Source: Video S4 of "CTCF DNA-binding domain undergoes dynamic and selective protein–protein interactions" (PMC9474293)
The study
The authors examine the DNA-binding domain (DBD, zinc fingers 3-7) of human CTCF, a protein that organises chromatin in three dimensions. They study it in cells with a light-inducible reporter and in the test tube with purified protein.

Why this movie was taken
It is part of the in vitro description of the purified domain. There are no cells in the field. Recombinant human CTCF DBD fused to eGFP, made in E. coli, is at 10 µM in buffer (20 mM Tris-HCl; 150 mM NaCl in the related assay) at room temperature, in a glass-bottom well plate. Green is eGFP fluorescence and shows where the fusion protein is. Single panel, confocal microscope. The red clock (h:min:s) runs from 0 to 5 min 42.861 s over 344 frames, about 1 s per frame; the general methods instead state every 3 s over 10 min. A white scale bar is drawn, but its length is not given for this movie (related still images use 24 µm).

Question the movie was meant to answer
How is the purified protein distributed in the buffer, and does this distribution change over time?

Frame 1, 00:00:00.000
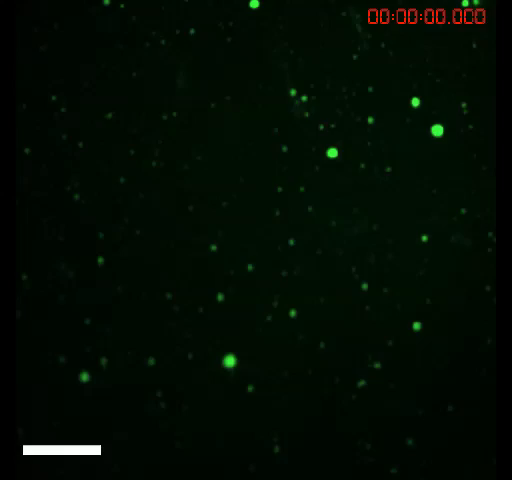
In cells, CTCF uses its zinc fingers to grip specific DNA sites, where it can halt cohesin and so anchor chromatin loops. Fingers 3-7 make most of the contacts with the core motif; each folds around a zinc ion, and together they present a basic, DNA-binding surface. Here that domain, fused to eGFP, is alone in buffer, without the rest of CTCF, cohesin or any stated DNA. The experiment therefore asks whether the domain stays dissolved or self-associates, and whether any assemblies change with time.

At the first time point the fusion protein is already unevenly distributed: it is concentrated in many separate bodies, a few large and bright among numerous small, faint ones, while the surrounding solution is dim. Assembly must have begun before recording. The larger bodies have compact, nearly round outlines, as expected if surface tension shapes a protein-rich liquid, so they are probably condensates formed by weak attractions between domains. One still frame cannot exclude compact aggregates, however, and the smallest bodies are too poorly resolved to judge. Some faint ones may simply lie out of focus, and the brightest look saturated, so their brightness does not measure protein concentration. Contacts followed by fusion and re-rounding would support liquid behaviour; persistent clumps would favour solid aggregation.

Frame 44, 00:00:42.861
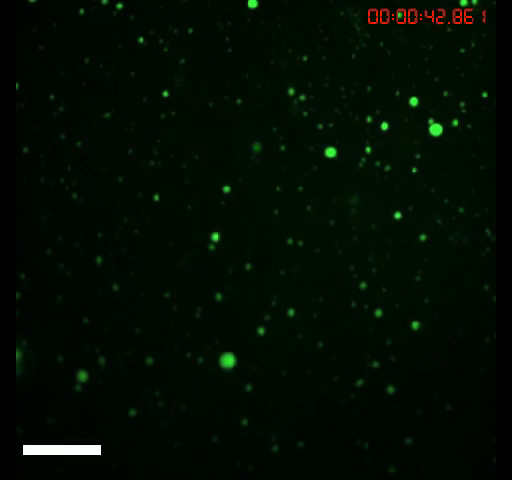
Bodies of the fusion protein are accumulating in the imaged layer, most likely because condensates already formed in the solution above are settling onto the glass. Dozens more are present after 43 s, and many appear within a few seconds at essentially finished size, then hold their place. Growth from new nuclei should instead show spots enlarging gradually where they start. Hazy bodies that shift or vanish between moments fit droplets still suspended out of focus. Some nucleation among the faintest spots cannot be excluded.

The bodies present from the start keep their relative positions and most change little in size, so exchange with the dissolved protein produces no clear growth on this timescale. The largest isolated one is an exception: its area widens by about a third, fastest in the first 20 s, while its centre dims slightly. A settled droplet flattening on the glass would do this, although uptake of protein could add to it. The stillness suggests adhesion; the basic domain probably sticks to negatively charged glass.

A small body that arrived beside one of the largest has stayed separate for about 20 s. Either they are not truly touching, perhaps pinned apart, or their fusion is slow, so liquidity remains unproven.

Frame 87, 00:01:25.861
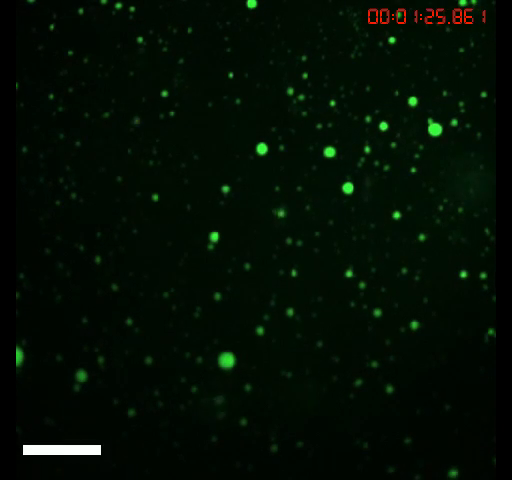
Settling is now directly supported. The hazy body among the larger condensates at 43 s became a compact, bright one at almost the same place within 7 s, and a second large condensate appeared by 57 s close to where only diffuse haze had been. Such haze is expected from a protein-rich droplet above the focal plane, and dissolved protein is unlikely to build a body this large in seconds. Smaller bodies keep arriving too, and fresh haze suggests more are still descending.

Both large newcomers roughly double in area within about 30 s of arrival, fastest in the first 10 s, then level off. They may be spreading as liquid wets the glass, but the last part of their descent into focus, with saturation, could look the same.

Bodies already on the glass stay put and most grow little, so the rising count mostly reflects delivery; the largest of the first bodies still widens, but more slowly than before. The small body beside one of the largest remains distinct after about a minute. Close neighbours have therefore not fused visibly, which fits pinning by adhesion, a viscous or gel-like interior, or simply no contact.

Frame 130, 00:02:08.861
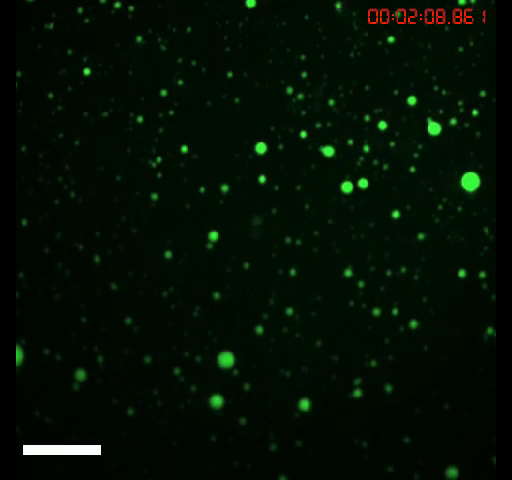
The largest condensate in the field has landed, and it probably flattens on the glass as a liquid would. Broad haze sharpens into a small, bright core by 1:40; that core then widens about 3.5-fold in area, quickly at first, and is still widening slowly at 2:09. A droplet whose contact with the glass expands until surface tension balances adhesion would behave this way. Growth from dissolved protein is unlikely because older neighbours barely change over the same time. The droplet's lower half sinking slowly through the focal plane could still mimic some of the widening. Two mid-sized condensates also emerge from haze and broaden, so the pattern recurs, strengthening the case for wetting.

Fusion remains slow or blocked. A small body joins the side of another large condensate by 1:40 and persists as a bump. The earlier satellite beside its large neighbour now looks more like a tapered projection, possibly a neck filling in, but the pair has not rounded up. Adhesion or a viscous interior could hold these shapes.

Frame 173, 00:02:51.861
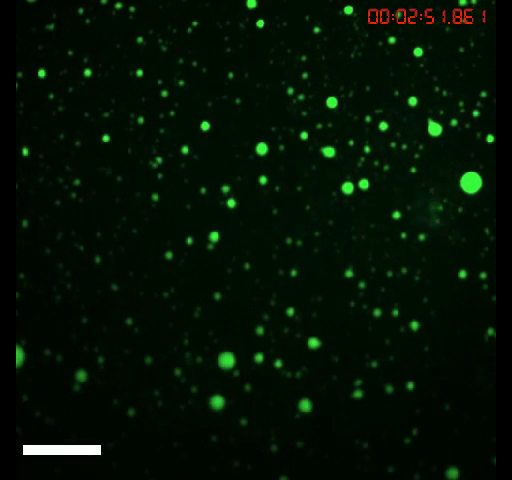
Condensates keep raining onto the glass, and the first plausible fusion appears. Roughly two dozen or more small to mid-sized bodies join the layer, most of them within one or two time points each. One descends through haze onto a small resident body in the group around the largest condensates at about 2:31; the two share a single oval outline as soon as the newcomer comes into focus, and that outline rounds up within about 8 s. Liquid coalescence would do this, although the newcomer landed almost centred on its neighbour and could simply cover it optically.

The largest condensate keeps spreading: it widens by roughly another 15% in diameter, ever more slowly, and stays circular. Continued wetting by a viscous droplet fits best, since most older neighbours change little. Near it, a bright hazy body sharpens around 2:45 and blurs again by 2:52, as expected of a suspended droplet that nears the glass without sticking.

The two attached satellites now share one outline with their hosts, one pair a blunt oval and the other a teardrop. Both stay about 1.3 times longer than wide, so any neck filling has not led to rounding. Pinning or high viscosity would hold such shapes.

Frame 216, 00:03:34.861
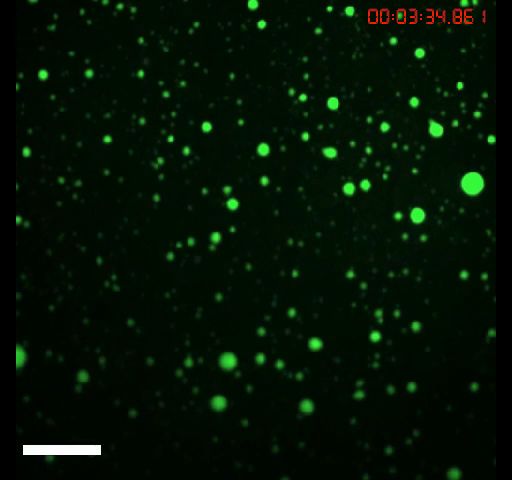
Another large condensate settles, and this one shows that droplets stay mobile until they touch the glass. Haze near the largest condensate drifts sideways as it sharpens, becomes a compact bright body by 3:05, then stays put. Two faint bodies under the original haze do not appear to move with it, so a suspended droplet probably passed over them and stuck where it landed. It widens quickly until about 3:13, then more slowly, going from a taller oval to nearly round. That fits a liquid spreading under surface tension, although its last descent into focus could contribute.

Smaller condensates keep landing, including one that emerges from haze by 3:20, so the suspension is not yet depleted. The largest condensate has almost stopped widening, as expected when wetting nears balance.

The oval and teardrop pairs barely change over these 43 s, so pinning to the glass or a stiffening, gel-like interior looks increasingly likely.

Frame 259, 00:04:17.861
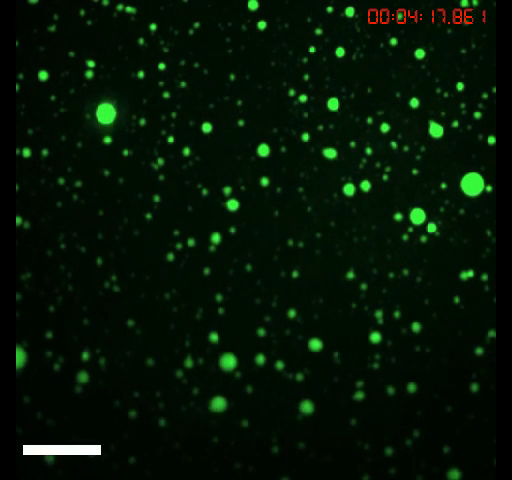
Settling still dominates, and another of the largest condensates has landed. Its haze appears by 3:48, drifts about a body-width while sharpening, and stops once a compact core forms near 4:04, again fitting a suspended droplet that sticks on contact. The core widens fast until 4:11, then more slowly into a near-circle, as in earlier probable wetting. It now covers a couple of faint resident bodies, which it may have engulfed or simply hidden; a small neighbour just beyond its edge stays separate.

Bigger droplets should sink faster, so one this large arriving so late probably started higher in the well, or grew by merging on the way down. Smaller condensates land throughout, so the suspension is still supplying material.

One newcomer touches, or nearly touches, a small resident and remains a two-lobed pair for at least 7 s. The older oval and teardrop also barely change, so fusion on the glass still looks slow or pinned.

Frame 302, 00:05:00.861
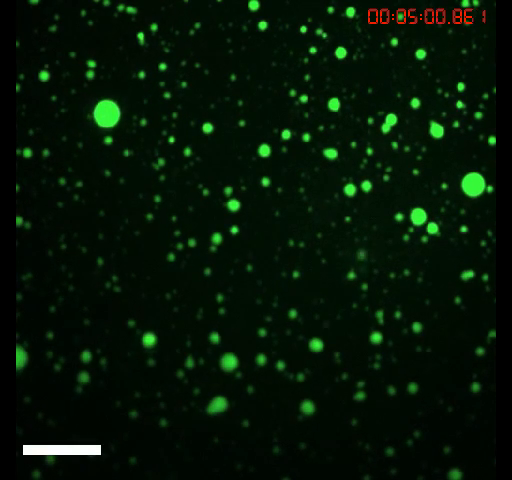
Fusion on the glass now has better support, though it is slow and uneven. The small two-lobed pair from the last note has become one oblong body, its waist filled in over about 40 s. A newcomer joins the side of another large condensate by 4:24, and its distinct lobe blends into a smooth, blunt wedge by 5:00. Surface tension filling the necks of viscous liquid condensates would do this. Yet a pair formed at 4:31 keeps its waist, and the older oval and teardrop hardly change, so adhesion or stiffening probably limits full rounding.

The latest large condensate widens by about another third, overtaking the previous largest, and slows as it does so, again as expected for wetting approaching balance.

Delivery continues but falls to about half its earlier pace, with some 12 to 17 arrivals in 43 s, so the suspension is probably running down. Haze at 4:39 becomes a compact, then broader condensate. Another body looks sharp at 4:53 but is hazy and slightly displaced at 5:00, so it may still be suspended, moving near the glass without sticking, unless a second body has replaced it.

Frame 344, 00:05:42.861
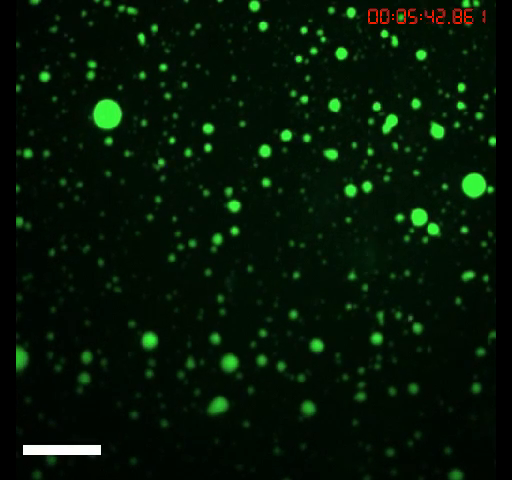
Delivery stays slow. About 14 small to mid-sized condensates join the layer in these 42 s, roughly half the pace before 4:18, four of them within the last 7 s, and no large one lands, so the biggest, fastest-sinking droplets have probably mostly settled. The hazy body left uncertain at 5:00 fades by 5:14; a similar one appears slightly displaced at 5:28, then fades again. A droplet wandering vertically near the glass without sticking would do this, though these could be two droplets.

Slow fusion gains support. A pair with a clear waist at 5:00 thickens at its neck into a tapered, single-outlined body, while the older teardrop and the blunt wedge barely relax. The largest condensate widens by less than a tenth, nearing wetting balance.

Overall, the domain-eGFP fusion was condensed from the first frame without any stated DNA, and later change is mostly settling, spreading and slow merging. Viscous, surface-pinned liquid fits best, but the movie does not test internal mobility or reversibility.

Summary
The purified CTCF zinc-finger domain, fused to eGFP, was already condensed at 0:00, with compact, protein-rich bodies in a dim solution. It probably self-associates through weak attractions, but assembly began before recording. Over 5 min 43 s, bodies accumulated mainly because suspended condensates sank and stuck to the glass. Haze sharpened into large bodies by 0:50–0:57, 1:40, 3:05 and 4:04, and two drifted sideways before stopping. Once landed, the large condensates widened quickly, then slowly, and stayed nearly circular, as expected of liquid wetting glass; their final descent into focus may contribute. The 4:04 arrival became the largest by 5:00. Most bodies present from the start grew only modestly, so uptake of dissolved protein contributed little visibly. Contacts merged unevenly: one landing at 2:31 appeared to merge and round within about 8 s, one small pair filled its waist within about 40 s, and an oval and a teardrop stayed incompletely rounded for minutes. Arrivals fell to about half their earlier pace after about 4:18. Viscous, surface-pinned liquid fits best.

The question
The movie answers this partly. Distribution is clear: the fusion protein is concentrated in discrete, mostly round bodies of widely varying size, with much dimmer solution between them (0:00 onward). It also changes clearly in the imaged layer: detectable bodies increase about threefold and larger ones appear (compare 0:00, 2:51 and 5:42). Haze becoming compact bodies (0:43–1:25, 2:51–3:34) shows that much of this is settling, so the total condensed protein may not have risen. Partial merging (4:17–5:42) supports liquid behaviour without proving it. One plane, saturated signal and no internal-mobility test leave onset, condensed fraction and material state open.

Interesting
1. Spreading seems more reliable than fusion: large condensates widen over tens of seconds, while some joined pairs stay unrounded for minutes. In another movie of the study, apparently of the same purified protein, a bleached spot inside a large body regains about half of its lost signal in roughly 2 min and most of it by 6 min. That favours a slow but mobile interior and surface pinning over a rigid gel. Condensates commonly adhere to and spread on glass because their surface tension is very low (PMC10586374). Confidence is moderate for the contrast, low to moderate for its cause. Passivated glass and fusion in optical tweezers would separate these.

2. Most settled small condensates change little: isolated ones present from the start gain about a fifth in area over the movie, some of which could be flattening or a focus change. The largest isolated initial body widens by about half while its centre dims, which looks more like spreading than growth. The solution may be near saturation, with ripening slow compared with settling. Confidence is moderate. Measuring dissolved protein after centrifugation and following bodies for hours in three dimensions would test it; dilution would test reversibility.

3. The domain condenses without any stated DNA. Zinc-finger contacts might suffice, but bacterial nucleic acid carried on this basic surface, or eGFP, could contribute. Confidence is high that condensates are present, low for the cause. Absorbance ratios, nuclease treatment, salt and zinc-chelation series, and eGFP alone would help.

